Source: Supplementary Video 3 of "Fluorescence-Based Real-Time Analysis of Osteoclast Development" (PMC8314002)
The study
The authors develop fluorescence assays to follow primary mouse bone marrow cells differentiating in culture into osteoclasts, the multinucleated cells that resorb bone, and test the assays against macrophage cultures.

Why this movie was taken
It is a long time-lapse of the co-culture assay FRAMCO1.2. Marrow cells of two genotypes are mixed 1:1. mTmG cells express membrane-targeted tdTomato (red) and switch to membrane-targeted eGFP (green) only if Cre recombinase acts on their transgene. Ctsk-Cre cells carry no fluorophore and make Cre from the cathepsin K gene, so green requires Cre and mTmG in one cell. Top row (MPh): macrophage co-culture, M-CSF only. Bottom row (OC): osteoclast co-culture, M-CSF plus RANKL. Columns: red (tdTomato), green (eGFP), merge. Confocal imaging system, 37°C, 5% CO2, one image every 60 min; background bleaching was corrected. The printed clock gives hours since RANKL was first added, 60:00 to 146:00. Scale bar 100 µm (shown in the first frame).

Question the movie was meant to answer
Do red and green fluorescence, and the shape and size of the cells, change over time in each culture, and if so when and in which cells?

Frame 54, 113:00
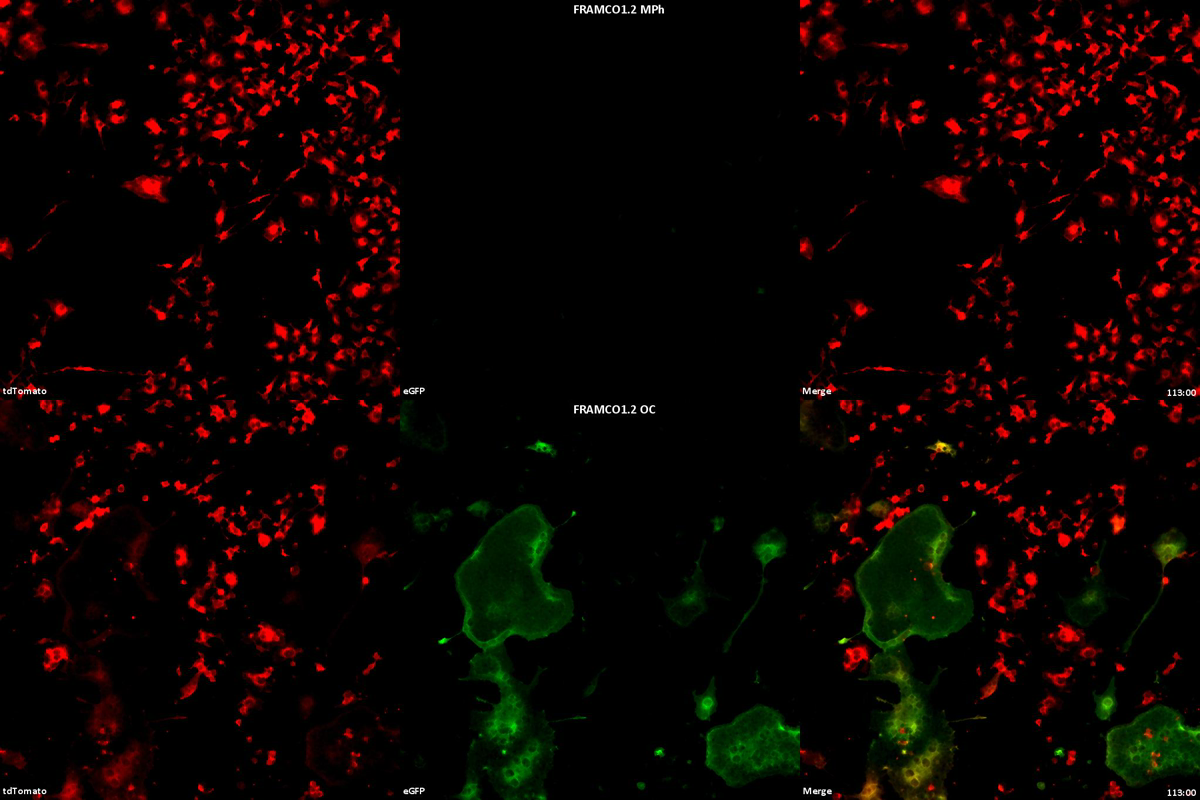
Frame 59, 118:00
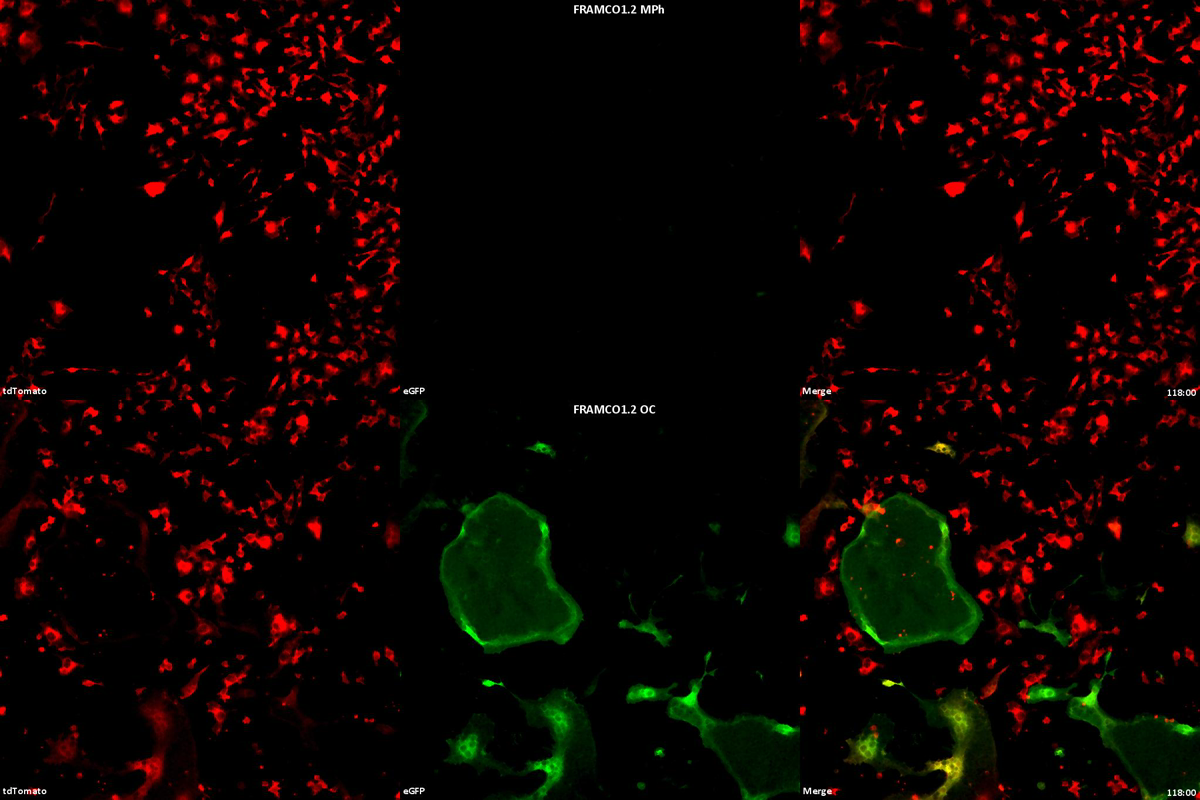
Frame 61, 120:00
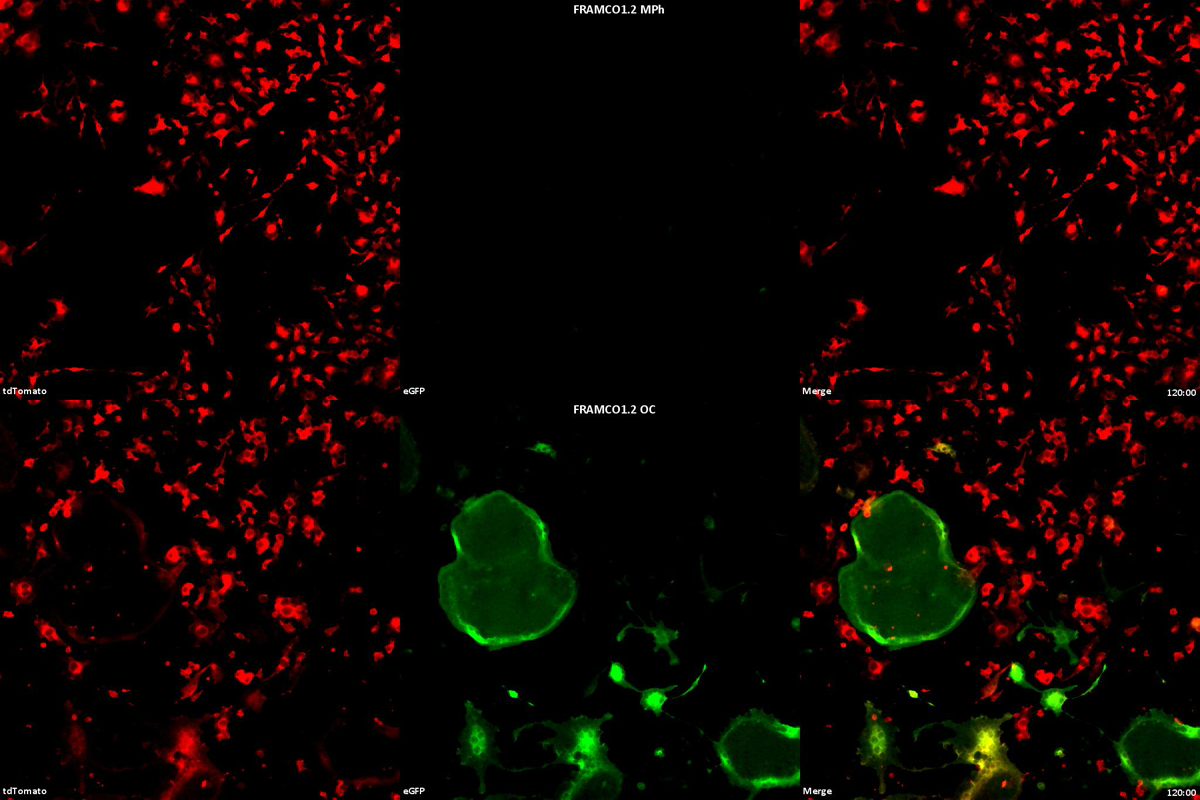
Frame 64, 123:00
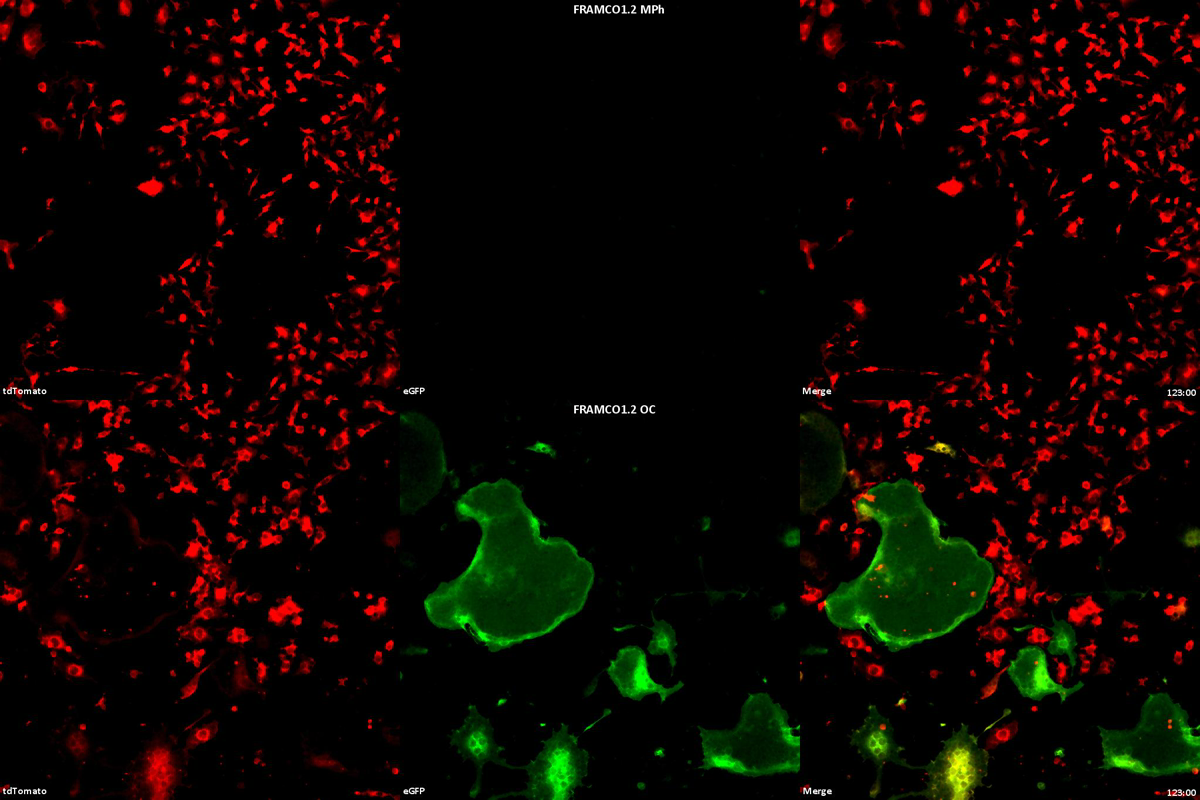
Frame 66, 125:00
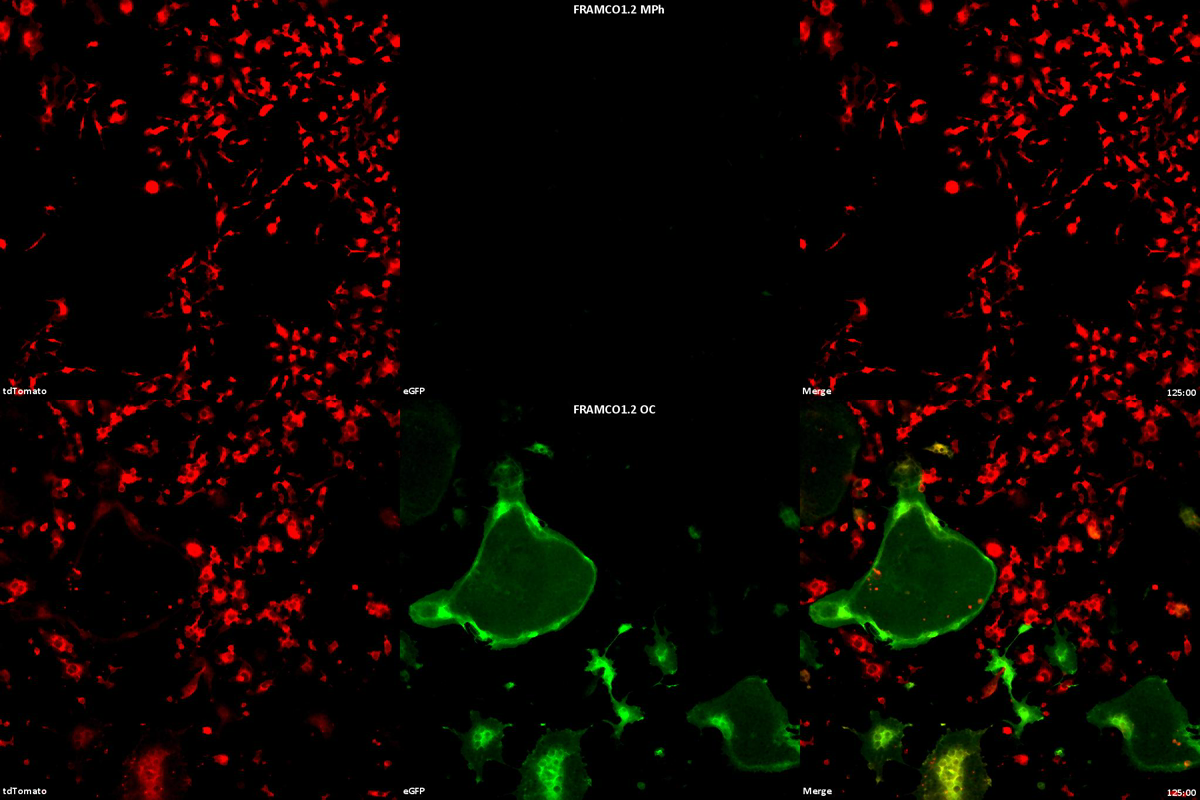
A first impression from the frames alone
Fission may have left one part nucleus-poor, and that part ruptured about 11 h later. Seen: the partner below keeps the clear nucleus-like ring cluster and more tdTomato as the neck breaks at about 115 h. The central part becomes a smooth, thin, eGFP-rich sheet in which I cannot make out a ring cluster. It ruptures at 125-126 h, while the ringed partner survives and later helps build the final giant. Known: osteoclast fission occurs in culture. Inference: unequal sharing of nuclei and endomembranes could set which product survives. The sheet also receives an arm that showed rings earlier, so its nuclei may only be flattened or out of focus.

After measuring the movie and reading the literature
Osteoclast splits, one part dies; nucleus-poverty unsupported
A giant bone-resorbing cell split in two and one part burst about ten hours later, but nuclei were visible in that part until about an hour before the split and a second cell lost its visible nuclei by spreading flat, so this single event gives no evidence that a shortage of nuclei caused the death.

This is one fission event in a movie without a nuclear label, so the proposed cause of death cannot be tested here. What can be checked is whether the evidence offered for it holds, and it does not.

The events are real. A large green osteoclast separates into an upper sheet and a lower partner at 114-115 h. The partner keeps nucleus-like rings and more tdTomato (red/green 0.77 against 0.03). The sheet tears between 125 and 126 h. The partner fuses with a neighbour at 132-133 h and becomes the final giant.

Calling the sheet nucleus-poor rests on its lack of visible rings. But an arm that had carried about eight rings joined the sheet at 110-112 h, the sheet held a four-ring cluster at 108 h, and rings are seen at its margin until 113-114 h. Its rim became brighter than its interior at 110 h, before the split (ratio 0.72 to 1.32, then 1.55 at 115 h). One other cell, at lower right, made the same change without a visible split (0.73 at 112 h, 2.09 at 119 h), lost its rings and lasted until 134-135 h. In the paper's Figure 6, 5 of 5 large green cells hold Hoechst-stained nuclei, 3 of them along the rim. And at least two ring-rich cells at upper left collapsed between 94 and 95 h.

Against my reading: nuclei were not counted in the sheet after 115 h; two cells in Figure 6 show a faint green patch over their nuclei; both ringless cells I followed died; and Figure 11E shows control green area still rising at Day 6, where Figure 8E falls. Three ring detectors failed, so ring counts are by eye, and the texture measure is not a nuclear count.

The colour difference predates the split, so it reflects earlier fusion more simply than fate. 'Thin' is unproven from one plane.

I therefore favour, at about 75%, a flat multinucleated cell with nuclei at the rim or out of focus, dying in the late loss of large cells. Flatness, size, age and imaging stress remain mixed. Jansen and colleagues already filmed osteoclast fission with unequal fates, including compartments with apoptotic nuclei (PMC3349023), and death of giant osteoclasts on plastic is described (PMC10703810). What is left is one timed example. The other two movies end at 122 h and cannot settle it.

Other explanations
R1. Sheet nucleus-poor and shorter-lived for that reason, about 7%. For: 1 of 1 split in which the ring-filled part lived and the smooth part died; sheet area about three times the visible partner at 115 h. Against: rings in the sheet until the split; smoothness began before it; ring-rich cells also die; Hoechst nuclei in 5 of 5 green cells.
R2. Flat state itself, or size and age with it, precedes collapse (compatible with the best explanation), about 35% as contributor. For: 2 of 2 ringless cells (central, lower right) and a left-edge smooth sheet, which still shows a ring at 129 h, collapse. Against: the ring-rich cells at 94 h died too; the final giant is spread yet alive at 146 h, with a ring cluster.
R3. Unequal share of old tdTomato membrane marks fate, under 5%. Against: the lower part was already redder at 105-109 h (0.56-0.79 against 0.09-0.36), apparently after taking in a tdTomato-rich cell around 97-101 h, and the yellow ring-rich cells died.
R4. Imaging stress or exhausted medium, about 30% as contributor. For: authors call the incubator not entirely optimized; medium exchanged before imaging. Against: partner survives.
R5. Fade or display artefact, under 2%: the tear is local to one cell and leaves a static remnant.

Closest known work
Nearest: PMC3349023 (Jansen 2012, opened at passages). Live imaging of mouse marrow osteoclasts with M-CSF and RANKL on plastic, and rabbit osteoclasts: compartments joined by thin tubes separate, can re-fuse, and some hold apoptotic nuclei, which the authors suggest lets the cell discard non-functional parts. Same: fission by thinning bridge, unequal product fate, later fusion. Differs: the poor product there has apoptotic, not few, nuclei; no split-to-rupture interval in the passages read. Left as new: only one timed example (10-11 h), not a new principle.
PMC10703810 (opened at passages): osteoclasts on plastic keep fusing to abnormal size until apoptosis; fusion, fission and apoptosis counted. Does not pair products of one fission in the passages read.
PMC7938889 (opened at passages): osteoclasts fission into osteomorphs in vivo, distinct from apoptosis.
PMC4751386 (abstract only): incomplete cytokinesis; different process.
Seven searches showed no paper testing nuclei per area of a fission product against its survival.

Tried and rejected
Three ring detectors missed obvious rings or fired on noise; counts discarded. Fine texture and rim/interior ratio follow the change of shape in both cells but fail as nuclear counts: texture rises again in the lower-right cell, and ringed cells (0.10-0.16) overlap dead remnant (0.10-0.12). eGFP brightness rejected as thickness. Video 1 is saturated for rings. In Video 2 a ring-shaped tdTomato osteoclast has nucleus-like rings in its rim and an empty centre, which supports rim placement but not the fission-rupture sequence. An annular green cell at 79-91 h was not used, as its fate was not followed.

